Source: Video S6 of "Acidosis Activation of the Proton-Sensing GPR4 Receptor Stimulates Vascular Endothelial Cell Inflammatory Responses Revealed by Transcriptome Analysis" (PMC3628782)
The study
The authors expose cultured human endothelial cells with normal or raised levels of GPR4, a receptor that senses extracellular acid, to media of different pH, and test gene expression and the binding of blood-type cells.

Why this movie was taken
It is one of six flow chamber movies (control vector or GPR4 cells, each at pH 8.4, 7.4 or 6.4). Here a monolayer of human umbilical vein endothelial cells (HUVEC) overexpressing GPR4 was treated for 5 h at pH 6.4. U937 human monocytic cells (1 million per ml) were then flowed over it in a parallel plate chamber at a wall shear stress of 0.5 dyne/cm2; flow lasted 5 min while video was taken. Single panel, apparently transmitted light with an amber tint; no fluorescent marker is shown. The first movie of the set is described as a 15-second clip; the length of this one, its frame interval and the flow direction are not stated. No clock or scale bar.

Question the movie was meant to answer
How do U937 cells behave as they flow over this treated endothelial layer: do any roll, attach or pass by?

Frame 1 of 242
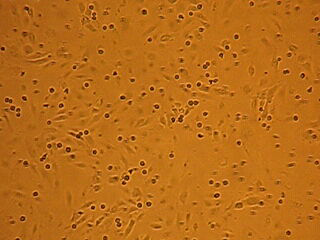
The endothelial layer here models a vessel wall exposed to inflammatory or ischaemic acid, with U937 monocytic cells standing in for blood monocytes. GPR4 senses protons through extracellular histidines and, in other work, signals largely through Gs and cAMP. Five hours at pH 6.4 is long enough for HUVEC to make and display new adhesion molecules. Typically, E-selectin binds sialylated ligands on monocytes through fast, short-lived bonds that support tethering and rolling, while VCAM-1 and ICAM-1 bind integrins such as VLA-4 and LFA-1 for firmer arrest. The gentle 0.5 dyne/cm2 shear pulls on those bonds, so the test is whether they hold.

The HUVEC lie flat and spread, some spindle-shaped, with so little contrast that their borders, and thus the layer's continuity, cannot be judged. Many U937 cells are already over them: compact, round, refractile bodies, single or in pairs and small clusters, some beside visible endothelial cells. Their sharp outlines suggest that many are at or near the endothelial surface, and probably some are already bound. Fainter, blurred bodies may be cells at another depth or moving during exposure. One frame cannot separate arrest, rolling and passage, nor show that acid or GPR4 caused any binding; that needs motion and the companion movies.

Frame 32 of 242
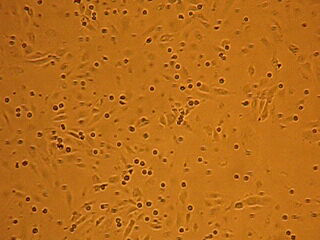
The U937 cells now separate into held and mobile populations, so the endothelial surface is retaining some cells while others pass. Single cells and pairs keep their places beside the same spread HUVEC throughout. Many other cells are replaced between views, including equally crisp ones, so a sharp outline was a poorer guide to binding than I suggested.

The endothelium is also catching new cells. In the lower-left part of the layer, two U937 cells drift in at just under one cell diameter per frame, brake within about three frames with no held cell in contact to block them, and then only creep. Another arrives beside a held U937 cell at the left and stays. Next to a spindle-shaped HUVEC, a held cell stays still for about 12 frames, then slips just over one diameter downstream. Braking that sharp fits tethering by the first bonds to the HUVEC; the slip fits bonds breaking at the rear while new ones form ahead, as selectins or VLA-4–VCAM-1 can allow. Neither the molecules nor the contribution of GPR4 is visible here.

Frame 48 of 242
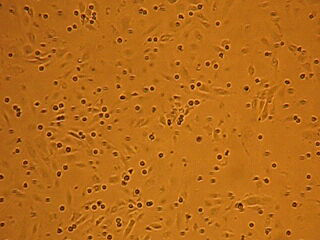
The endothelium keeps its hold on its bound U937 cells, adds a few, and lets the stream renew the rest. Singles and pairs stay beside the same HUVEC, resisting the shear, and no established bound cell clearly detaches. Two new cells stop against held ones and remain: one toward the upper edge of the layer, where the contact leaves a lasting pair, and one low in the left part, which brakes from about one diameter per frame to almost nothing within two or three frames. Blocking or secondary capture could explain these two. Other crisp neighbours of held cells come and go, so many apparent pairs are only passages.

In the upper left, another cell brakes to less than a tenth of its drift speed and then creeps just over one diameter in about 15 frames, too slow for free drift, so short-lived bonds probably restrain it. Mobile cells travel left to right at different steady speeds: one in the lower-left part moves just under one diameter per frame, while another covers about twice that and overtakes it. In laminar flow, cells nearer the wall move more slowly, so steady slow transit alone should not be counted as rolling.

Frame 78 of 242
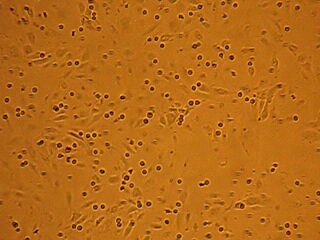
The endothelium both captures and releases U937 cells in this interval. Five cells drift in at about one diameter per frame, brake and stay: one beside the left edge of the layer, one in its lower-left part, and three near or just above the centre. Most brake within two or three frames, and none touches an already held cell, so blocking cannot explain them; bonds to the HUVEC probably do. The lower-left one slows in two stages, creeping about two diameters before it holds.

Other bonds fail. In the lower-left part, a cell caught some 30 frames earlier lets go as a passing cell reaches it and moves off at about half a diameter per frame. The creeping cell in the upper left also breaks free. Toward the upper right, a cell brakes, creeps nearly two diameters over about 20 frames in small steps, then rejoins the stream, which is rolling-like transient binding, although rotation cannot be resolved.

Beside the lower-left spindle-shaped HUVEC, a held cell edges downstream by about one diameter over 30 frames, closing on another held cell, too slowly for near-wall drift. The cells held since the start stay in place or nearby.

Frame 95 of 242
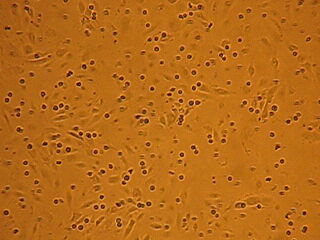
The endothelium still holds a subset of U937 cells while shear carries most past, and one passing cell now shows a brief delay. Approaching the U937 cell held against a spread HUVEC in the lower-right part of the layer, it travels steadily at just over one diameter per frame, almost stops for about two frames alongside the pair, then regains its full speed downstream. A few short-lived bonds could brake it this way, but so could collision with the held cell or disturbed flow around it. It is a transient interaction, not lasting capture.

The five cells caught in the last interval all remain, some still creeping by up to a diameter, so those were real captures. A new one joins near the right edge of the layer: a cell drifting at one diameter per frame brakes within about two frames close to a held cell and stays. The creeping cell by the lower-left spindle-shaped HUVEC now barely advances beside its held neighbour. Its bonds may have become more stable, or the neighbour may be blocking it. The smooth region right of centre carries only passing cells. Retention is therefore patchy, perhaps because adhesion molecules or HUVEC coverage vary.

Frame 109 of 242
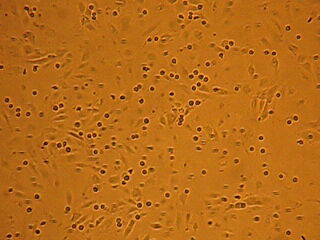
The endothelium keeps its established attachments, adds one, and lets the stream carry most U937 cells past. Many singles and pairs hold beside the same HUVEC, including the cell on the spread HUVEC in the lower-right part of the layer. By the lower-left spindle-shaped HUVEC, the formerly creeping cell now stays put, which fits either stabilised bonds or a block by its neighbour. Just above the centre, a cell drifting at about one diameter per frame brakes within two or three frames as it nears a held cell, then only creeps toward it. The braking begins before contact, so bonds to the HUVEC are likelier than a collision.

In the smooth region right of centre, most cells cross at nearly constant but different speeds, from roughly half a cell diameter to almost two per frame. Faster cells draw level with slower ones, form brief apparent pairs, then pull ahead without either changing pace, which favours drift at different heights. One exception, farther downstream, drops from almost one diameter per frame to a near stop at the end of the interval, so this surface can tether a cell at least briefly. I see no release of an established cell.

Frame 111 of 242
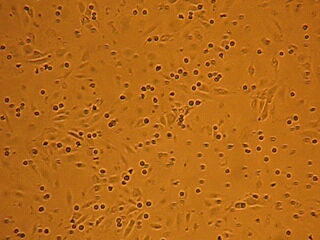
The HUVEC hold their established U937 cells, and most passing cells are still not captured even when they come right alongside. Near the centre of the layer, one fast cell crosses a single held U937 cell at over two cell diameters per frame, and a slower one passes a held pair at just over one diameter per frame. Neither visibly slows, so a held cell is not necessarily an effective obstacle or secondary capture site. Another passes the held pair on the lower-right spread HUVEC at a steady pace, unlike the earlier cell that was delayed there.

One exception is a mobile pair near the centre, which covers roughly half as much distance in its second step as it nears a stationary cell. Brief bonds or crowding by that cell could brake it; two steps cannot establish rolling or capture.

In the central HUVEC-associated cluster, the most downstream-lying contact is obscured by a fast passing cell, so release cannot be judged.

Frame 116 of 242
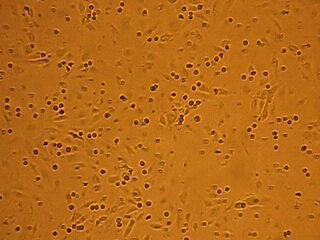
The endothelium keeps its bound U937 cells, while most cells above it are sorted by the flow rather than by adhesion. Singles and pairs still hold beside the same HUVEC, including those at the lower-left spindle-shaped cell. The central cluster remains after the fast cell clears it, so no release is evident there.

The braked pair near the centre keeps slowing and edges past the held cell it had reached. That cell did not stop it, so continued drag by the HUVEC is now likelier than simple crowding. Right of centre, the cell that had nearly stopped stays put for four or five frames, then moves off at almost one diameter per frame: a brief tether, not capture.

One U937 cell with a larger, softer image passes over a held cell and then the central cluster at a steady two to three diameters per frame. It is probably higher in the stream, beyond adhesion's reach. A tight group right of centre spreads apart as its members travel at different steady speeds, so they were passing neighbours, not an aggregate. In the lower-left part, a slower cell reaches a held pair and appears to slow in its last step. Blocking or new bonds could explain this, but it is too brief to call capture.

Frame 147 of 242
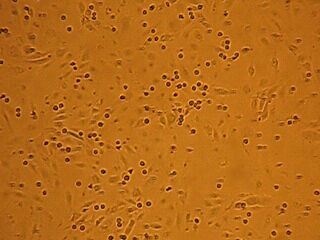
The endothelium near the centre of the layer now slows two U937 cells and stops one of them, a clear rolling-like creep to arrest. They are the mobile pair whose braking I left open at frame 111. They come nearly to rest in contact about two diameters past the held cell, then separate. The trailing cell creeps about one diameter and stays put for the last ten frames. The leading cell keeps moving downstream, about two diameters in the last 20 or so frames. At roughly a tenth of a diameter per frame, it is far slower than free drift, so short-lived bonds probably brake it. The trailing cell probably gained more durable ones, though its rotation and its molecules remain unseen.

A little downstream, the cell caught just above the centre creeps about half a diameter, then stops against a held neighbour; stronger bonding or blocking would both fit.

Near the lower-right edge, another cell brakes sharply, creeps about one diameter over ten frames, then lets go and drifts away, so early bonds often fail before they strengthen. Other singles, pairs and the central cluster hold, while most traffic still passes.

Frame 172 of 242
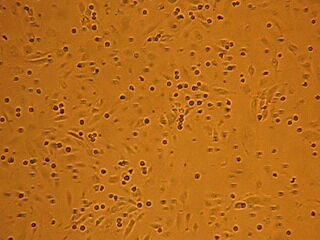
The endothelium keeps its bound U937 cells and goes on adding new ones, although most traffic still passes. Near the centre, a cell drifting well above one diameter per frame stops abruptly and holds for the rest of the interval. In the lower-left part of the layer, two cells brake and then creep about one diameter; one rests beside the same small HUVEC that caught and lost a cell earlier, so that spot is repeatedly adhesive. Nearer the left edge, a third slows over about ten frames and is still edging forward. None of these touches a held cell as it brakes, except perhaps the one near the centre, so adhesion to the HUVEC is the likelier cause.

Toward the upper right, a U937 cell touching a held neighbour creeps downstream by a little under one diameter, then stays put over roughly the last eight frames. Its stop could reflect stronger bonding or a better-supported position.

In contrast, a lower-left cell travels at about one diameter per frame past the held chain and reaches the pair beyond the spindle-shaped HUVEC. It looks like a third member of that group, but its pace suggests drift. I see no clear release of an established cell, although crowding in the central cluster obscures some identities.

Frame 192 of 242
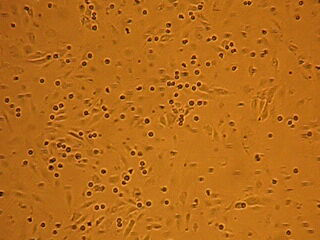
The endothelium in the lower-left part of the layer makes two new captures close together. The first, just downstream of the held chain beside the spread HUVEC, arrives at one diameter per frame, brakes within two or three frames, creeps a little under one diameter more, then holds. The second follows at a steady 0.4 diameter per frame, slower than most traffic, then stops just upstream of it and holds for about ten frames. First tethers giving way to firmer integrin bonds is probable, and the first cell's braking cannot be blamed on an obstacle as easily as the second's stop; rotation remains unseen.

Other cells are caught elsewhere in the same way: one between two held cells near the centre, one just upstream of a held cell left of centre, and one toward the upper right. Nearer the left edge, the slowing cell moves on in steps, resting and then slipping about a diameter, so its bonds hold only for a time. Another cell drops from nearly one diameter per frame to about a fifth of that as it reaches a small spindle-shaped HUVEC, and is still creeping: braked, not arrested.

The third member of the pair beyond the spindle-shaped HUVEC has gone, confirming passage. I see no clear release of an established cell.

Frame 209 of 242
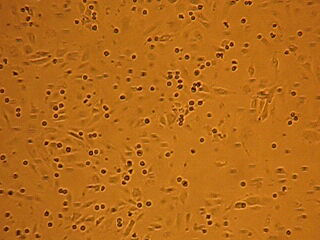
The endothelium turns more slow contacts into attachments but also loses one. In the lower-left part of the layer, the U937 cell creeping beside the small spindle-shaped HUVEC, probably the one I left unresolved at frame 192, edges forward by a little under one diameter, then holds for roughly the last eight frames. This fits weak bonds giving way to longer-lived ones, probably through integrins. Lower down, another cell advances at about half a diameter per frame, then brakes abruptly just upstream of a held cell and barely creeps afterward. Blocking could explain that stop, but not the one higher in the left part, where a cell brakes in three or four frames with no held neighbour near it.

Toward the lower-left edge, the cell that had been moving in steps rests for about ten frames, then breaks free and drifts off at almost half a diameter per frame. It had crept more than two diameters over 40 frames, the longest transient adhesion so far. Near the centre, two held cells slip a little over one diameter within a few frames, so their bonds yield without failing. Many singles and pairs hold beside the same HUVEC, but crowding hides some identities in the central cluster.

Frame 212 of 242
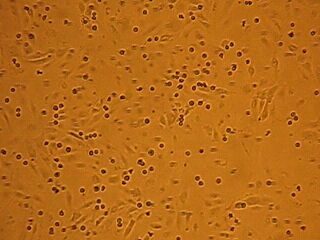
The endothelium brakes one passing U937 cell while nearly all the other traffic keeps its pace. On the left side of the layer, above the spindle-shaped HUVEC, a cell drifts in at almost one diameter per frame, slows over successive steps to about a third of that, and comes to lie beside the lowest cell of a held trio. New bonds to the HUVEC probably supply the drag, but contact with the held cell could too, and lasting retention is not yet shown.

Closeness alone does not do this. Near the centre, another cell skims a held pair at a steady diameter per frame and emerges downstream. One leaves the central HUVEC-associated cluster just as steadily, while the cell it overlapped stays put; that is passage rather than release. Right of centre, crowded cells separate at constant but different speeds, again favouring drift. The lower-left attachments hold, including the cell that braked abruptly in the last interval.

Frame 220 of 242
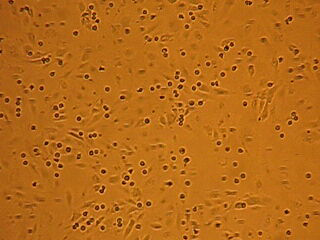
The endothelium lets one braked U937 cell go while stopping others. Above the lower-left spindle-shaped HUVEC, the cell that came to rest beside the held trio lingers briefly, then moves downstream at roughly half a diameter per frame. Its earlier slowing was therefore a transient contact, not capture; weak bonds breaking or the cell slipping round its neighbour would both fit.

Near the centre, two small touching cells leave a held cell on an elongated HUVEC and move downstream together. They slow from roughly half a normal cell diameter per frame to about a quarter, and barely move in the last step. Adhesive drag on the pair is probable, with no obvious cell blocking it. In the last few frames, one cell low in the left part of the layer and another above the centre also drop from nearly one diameter per frame to a stop with no held cell touching them. All need longer retention to count as arrest.

Right of centre, two freely moving pairs keep nearly steady paces, and in each the upstream cell overtakes its partner, confirming chance neighbours at different speeds. The central cluster, spread-HUVEC pair and many lower-left attachments still hold.

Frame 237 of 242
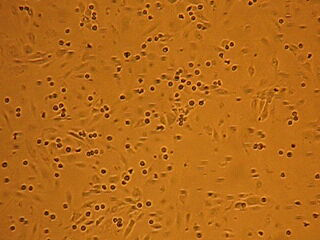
The endothelium loosens its hold on one bound U937 cell without losing it. The lowest member of the held trio above the lower-left spindle-shaped HUVEC stays put at first, then creeps downstream by about one diameter over roughly the last 12 frames while its two partners hold. At about a tenth of a diameter per frame, it is far slower than drift. Bonds probably break and re-form under load, though a push from cells brushing past is possible.

The cell that left this trio earlier moves at nearly one diameter per frame, slows to less than half of that beside the next held pair, then regains its pace: a second transient delay. Farther up the left side, another cell stops for about ten frames with no held neighbour, then starts to move off, so adhesion there failed early. By contrast, the cell that broke free near the lower-left edge is probably caught again downstream, creeping toward a held pair, and a new one stops toward the upper right. One cell can thus bind, release and bind again.

A compact clump in the upper left drifts steadily past the elongated HUVEC, uncaptured. Near the centre, the coupled pair advances only about half a diameter in 17 frames, strengthening the case for near-arrest, and the two other recent stops still hold.

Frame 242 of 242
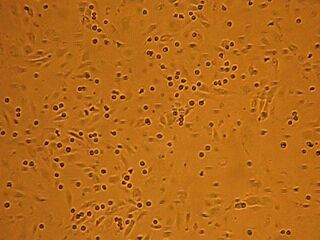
The endothelium ends the movie holding far more U937 cells than it began with: about 43 were stationary at the start and a little over 70 now, roughly one added every eight frames. Almost all of the first group are still within about one diameter of where they began. The lowest cell of the trio above the lower-left spindle-shaped HUVEC, which had been creeping, now stays put, so its bonds probably reset rather than failed. The coupled pair near the centre also holds, though five frames is a short test. On the left side, the cell that held for ten frames has drifted off.

A cell beside a held one just upstream of the central cluster drifts to that cluster at a steady one diameter per frame. Behind it, another slows modestly as it overlaps the same held cell; crowding or adhesion could explain this, and the movie ends before it resolves. The clump drifts on without stopping, so aggregation does not ensure capture.

Across the movie, most cells pass, but captures outnumber releases, and many new cells creep or roll slowly before holding. This movie alone cannot show that acid or GPR4 caused the retention; selectin and integrin roles remain inferred.

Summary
The acid-treated, GPR4-overexpressing HUVEC form an adhesive surface that gains U937 cells throughout. About 43 were stationary at the start and a little over 70 by frame 242, roughly one net capture every eight frames, and almost all of the first group stayed within about one diameter of where they began. Most other cells passed at steady, differing speeds, typically one to two diameters per frame, which fits drift at different heights. New captures were abrupt: cells drifting near one diameter per frame usually braked within two to four frames, often crept one or two diameters over tens of frames (for example 24–50, 70–110, 128–152), then held. Binding also failed: several recently braked cells let go after about 5 to 40 frames (frames 51, 53, 75, 112, 142, 208 and 236), and one was probably caught again downstream. Held cells sometimes slipped about a diameter and then held again. Probably selectins or VLA-4–VCAM-1 tether cells and activated integrins hold them, but no molecule is visible. In a static assay from earlier work, antibodies to E-selectin, VCAM-1 or ICAM-1 each reduced U937 binding to such cells (PMC3217975). If this clip shares the roughly 15 frames per second implied by the first movie, it lasts about 16 seconds and braking takes about 0.2 seconds.

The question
All three behaviours occur, but unequally. Most U937 cells pass, many are firmly attached with more added, and some move slowly enough to suggest rolling or creeping, either before holding or before release. Attachment and passage are clear. Rotation is unresolved, so true rolling is only probable. Blocking by a neighbour can explain a minority of stops, since most captures occurred without contact with a held cell. This movie alone cannot show that GPR4 or acid increased adhesion. In the five companion clips, counted the same way, only about 0 to 11 cells were stationary, with almost no rise, although many cells flowed past. That supports dependence on both GPR4 and acid, but there is one clip per condition and HUVEC density and image contrast differ.

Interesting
1. Retention is patchy: captures cluster in the left and central areas, while the smooth region right of centre kept none, although about as many cells crossed it as crossed the left. One cell there paused for a few frames (107–112) and left. HUVEC may differ in adhesion molecules or GPR4 level, or coverage may be incomplete. I am fairly sure of the pattern, unsure of the cause. Test by staining E-selectin, VCAM-1 and junctions, then mapping captures.

2. Cells brake abruptly, creep, and then either hold or let go. This could be a race between bond strengthening and shear. Confidence is high for the motion, low for the mechanism. Test with faster, high-magnification imaging, blocking antibodies to VLA-4, E-selectin or PSGL-1, and cell-sized inert beads.

3. Bound U937 cells stay compact and refractile, with no obvious spreading or transmigration. Arrest may not have progressed to spreading, or the time was too short. I am fairly sure at this resolution. Test with longer flow, added chemokine and actin imaging.

